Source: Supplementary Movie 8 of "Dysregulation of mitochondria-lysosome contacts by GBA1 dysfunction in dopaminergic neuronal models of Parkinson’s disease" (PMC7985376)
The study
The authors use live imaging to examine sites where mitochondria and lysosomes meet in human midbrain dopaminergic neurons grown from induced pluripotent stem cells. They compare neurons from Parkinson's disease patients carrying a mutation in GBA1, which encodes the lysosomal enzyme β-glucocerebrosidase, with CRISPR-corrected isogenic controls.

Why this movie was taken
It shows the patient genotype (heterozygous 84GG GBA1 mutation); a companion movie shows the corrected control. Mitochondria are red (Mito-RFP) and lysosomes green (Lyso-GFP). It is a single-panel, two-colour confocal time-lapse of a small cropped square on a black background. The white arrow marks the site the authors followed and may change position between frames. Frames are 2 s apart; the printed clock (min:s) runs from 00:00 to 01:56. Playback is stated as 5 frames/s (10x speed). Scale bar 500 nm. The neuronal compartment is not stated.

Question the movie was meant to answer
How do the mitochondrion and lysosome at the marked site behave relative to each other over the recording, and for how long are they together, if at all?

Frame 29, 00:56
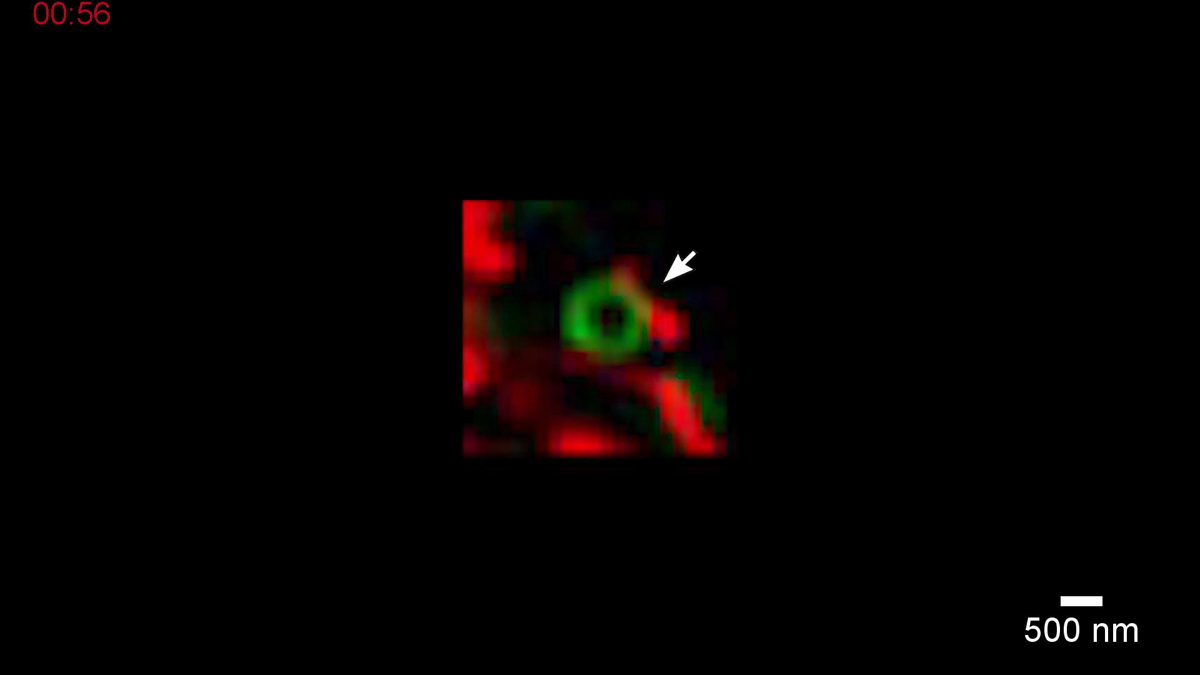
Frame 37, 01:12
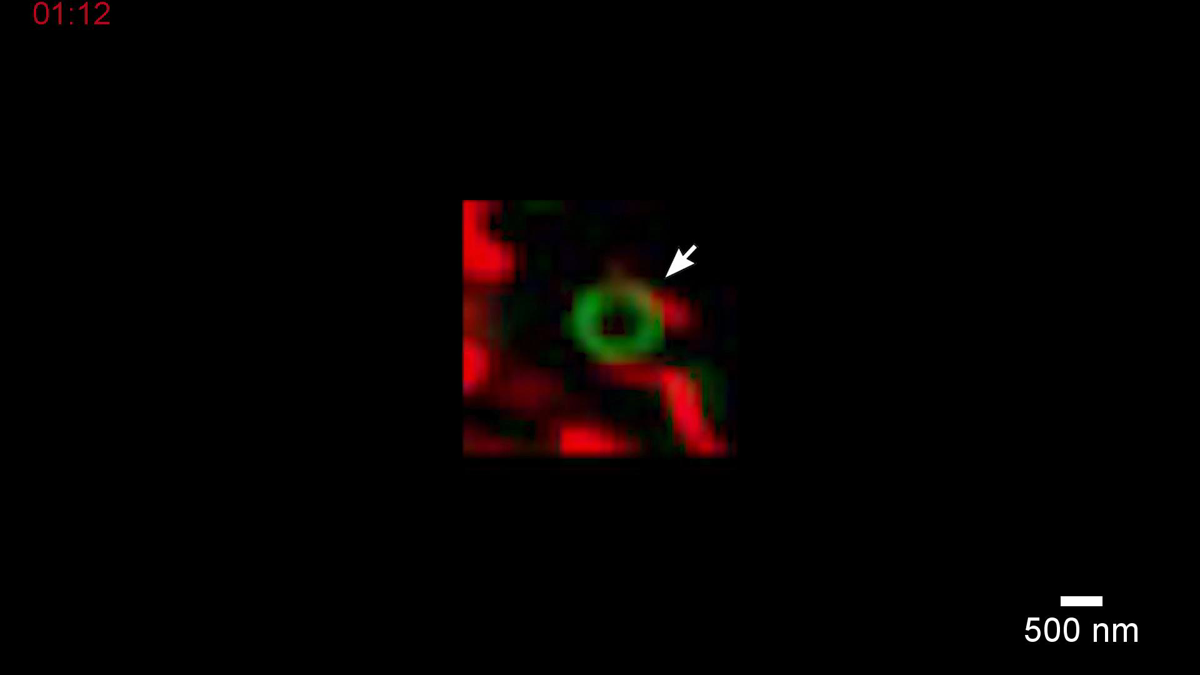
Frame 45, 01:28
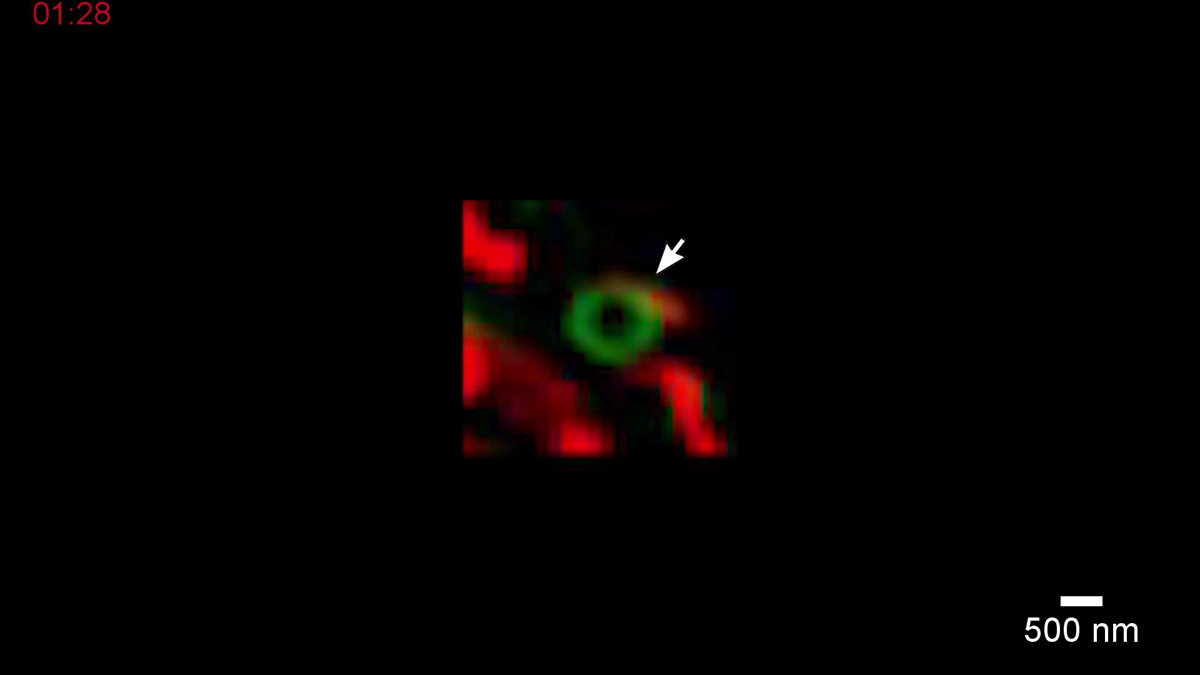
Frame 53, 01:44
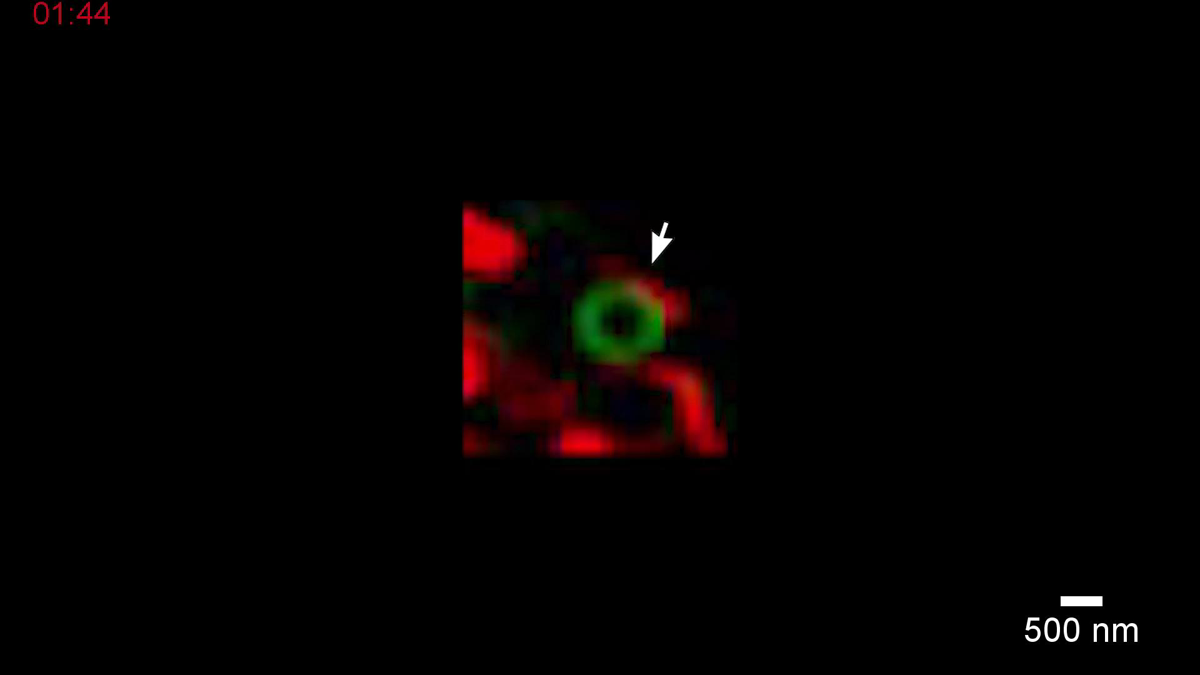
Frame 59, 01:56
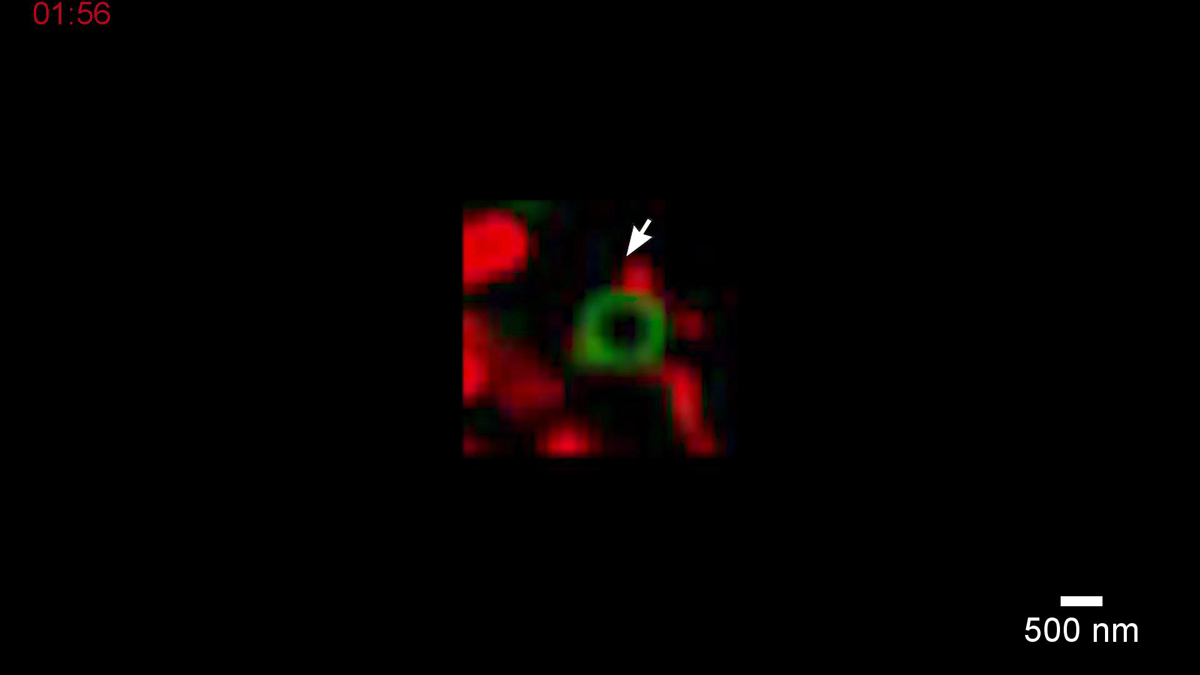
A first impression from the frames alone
A mitochondrial lobe is followed within seconds by a thin strand under the lysosome that briefly seems to bridge neighbouring mitochondria. Seen: at 01:14-01:16 the end of the longer mitochondrion forms a bright lobe on the lysosome's lower rim. It dims by 01:18. At 01:20-01:24 a thin Mito-RFP strand runs past the lower rim and opposite flank toward mitochondria on the far side, and the bright body of the longer mitochondrion looks shorter at 01:22. The strand is gone by 01:26. A second lysosome sits near its far end from 01:16. The largest displacement of the followed lysosome comes at 01:22-01:26, overlapping the strand's loss. Established: mitochondria in other cells extend thin tubules along microtubules. Inference: the lobe may be the leading end of a tubule that extends past the lysosome, briefly bridges two mitochondria, then retracts, breaks or leaves focus, disturbing the lysosome. The earlier notes treat the lobe and strand as separate events.

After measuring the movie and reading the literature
Mitochondrial thread briefly re-extends beneath a lysosome
In one recording of one Parkinson's patient neuron, the end of a mitochondrion beside a large lysosome thickened, and then for three frames a thin thread ran under the lysosome to a neighbouring mitochondrion, along a route that a thicker arm had filled earlier in the movie.

What cannot be tested comes first: this is one event in one single-plane movie, with no z-stack, microtubule label or photoactivation. Cause and mechanism are untested.

The followed lysosome is a ring about 1 um across, cupped by two mitochondrial pieces: the marked nub at upper right, and a longer mitochondrion whose bent end lies under the lower rim. The first reader's sequence is real. The bent end swells into a bright lobe in frames 38-39 (lower-rim red 66 to 142), dims in frame 40, and in frames 41-43 a thin strand runs under the lysosome and up its opposite flank to the upper-left mitochondrion. In the gap the signal is 33-42 against 4 +/- 3. By frame 44 it is gone beyond the lower rim.

The reader missed that in frames 1-14 an arm of the longer mitochondrion already filled nearly this route. It shortened over frames 15-17, when whole-crop red also fell, so part of that loss may be focus. The strand is better described as a brief return along an old path. The arm is in Fig. 3g at t=0, and the lobe probably at t=112 s, both unlabelled.

The best reading is mitochondrial tubulation, about 55% likely. The front moves from 1.22 to 0.46 to 0.05 um from the neighbour, then back to 1.32 um. Several measurements go against it or weaken it. Continuity with the lobe is poorest in frame 41. Summed red is not conserved. The bright body's edge retreats by 0.3 um, but the body box brightens, and similar edge positions recur later. The upper-left mitochondrion brightens at frame 40, before the strand (all). A standing tubule tilting through focus is the main rival; other regions keep their sharpness, but local tilt cannot be excluded. Fusion is not shown.

The mechanical claim fails. The lysosome's largest steps fall at frames 43 and 45, but the first comes while the strand is intact, and a smaller excursion at frames 30-31 has no strand.

Similar tips beside lysosomes appear in 2 of 5 other movies, both wild-type; the full sequence in 0 of 5. A link to GBA1 is unsupported. The searched paper text and supplement do not describe the strand. Extension, retraction and connections lasting seconds are established elsewhere. What remains new is one example beside a lysosome in a human dopaminergic neuron. Rates need caution: figure times exceed the movie clocks about 1.5-fold.

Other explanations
1. A thin tubule always present that tilted through focus (about 25%). For: single plane; weak stubs recur on this route, f27-29, f47-48, f55-57; whole-crop red fell at f15. Against: sharpness of four other regions is fairly steady over f38-44, and the front moves 1.22, 0.46, 0.05 um; the body edge retreats at the same time. Local tilt is not excluded.

2. The strand comes from the upper-left mitochondrion, or both ends grow together (about 15%). For: the upper-left box rises from 93 to 157 at f40, red appears at that end of the path (82) before the strand, and f41 has two dips. Against: no front is seen advancing all the way from that side.

3. A separate thin mitochondrion passing by (about 4%). For: the bead in f41. Against: it follows the earlier arm's path and joins the elbow.

4. Compression, bleed-through or drift (about 1%). Against: three successive frames, 10 or more background SDs in the neck box, outside the green ring.

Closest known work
Nearest: PMC10215794 (review, opened): mitochondria extend and retract thin membrane tubules; matrix GFP can pass through a transient tubular connection within seconds; protrusions reported in neurons. Same kind of event and similar time scale. Left as new: only that this one lies beside a lysosome in a human dopaminergic neuron and retraces a path held earlier (one event).

PMC7478960 (opened): dynamic tubulation driven by KIF5B along microtubules, with fusion into a network. Same behaviour; differs in markers and perturbations, and lysosomes are not its subject. It cites Wang 2015 (Cell Res); not opened.

PMC10998583 (opened): thin tails pulled from a bulkier body, which disconnect or retract. Same geometry; different cells (COS-7, U2OS and others).

PMC9437119, PMC8844575 (listed in a check, not opened): lysosome untethering and mitochondria-lysosome contacts; the openings shown do not describe this event.

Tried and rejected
The first ring tracker locked onto the wrong place in frames 1-31; two replacements agree on the f43 and f45 displacements. Summed red as a conservation test came out against simple transfer, though clipping and cropping limit it. Displacement as a consequence of strand loss: rejected, the first step precedes the loss. Body shortening as proof of supply: weakened, because the body box brightened and similar edge positions recur at f56-57. Some top-edge values of 80 (f14, 17, 19, 55) are hits at the search limit and were ignored. Whole-field focus change over f38-44: not supported, proxy uncalibrated. Patient-specific effect: dropped.

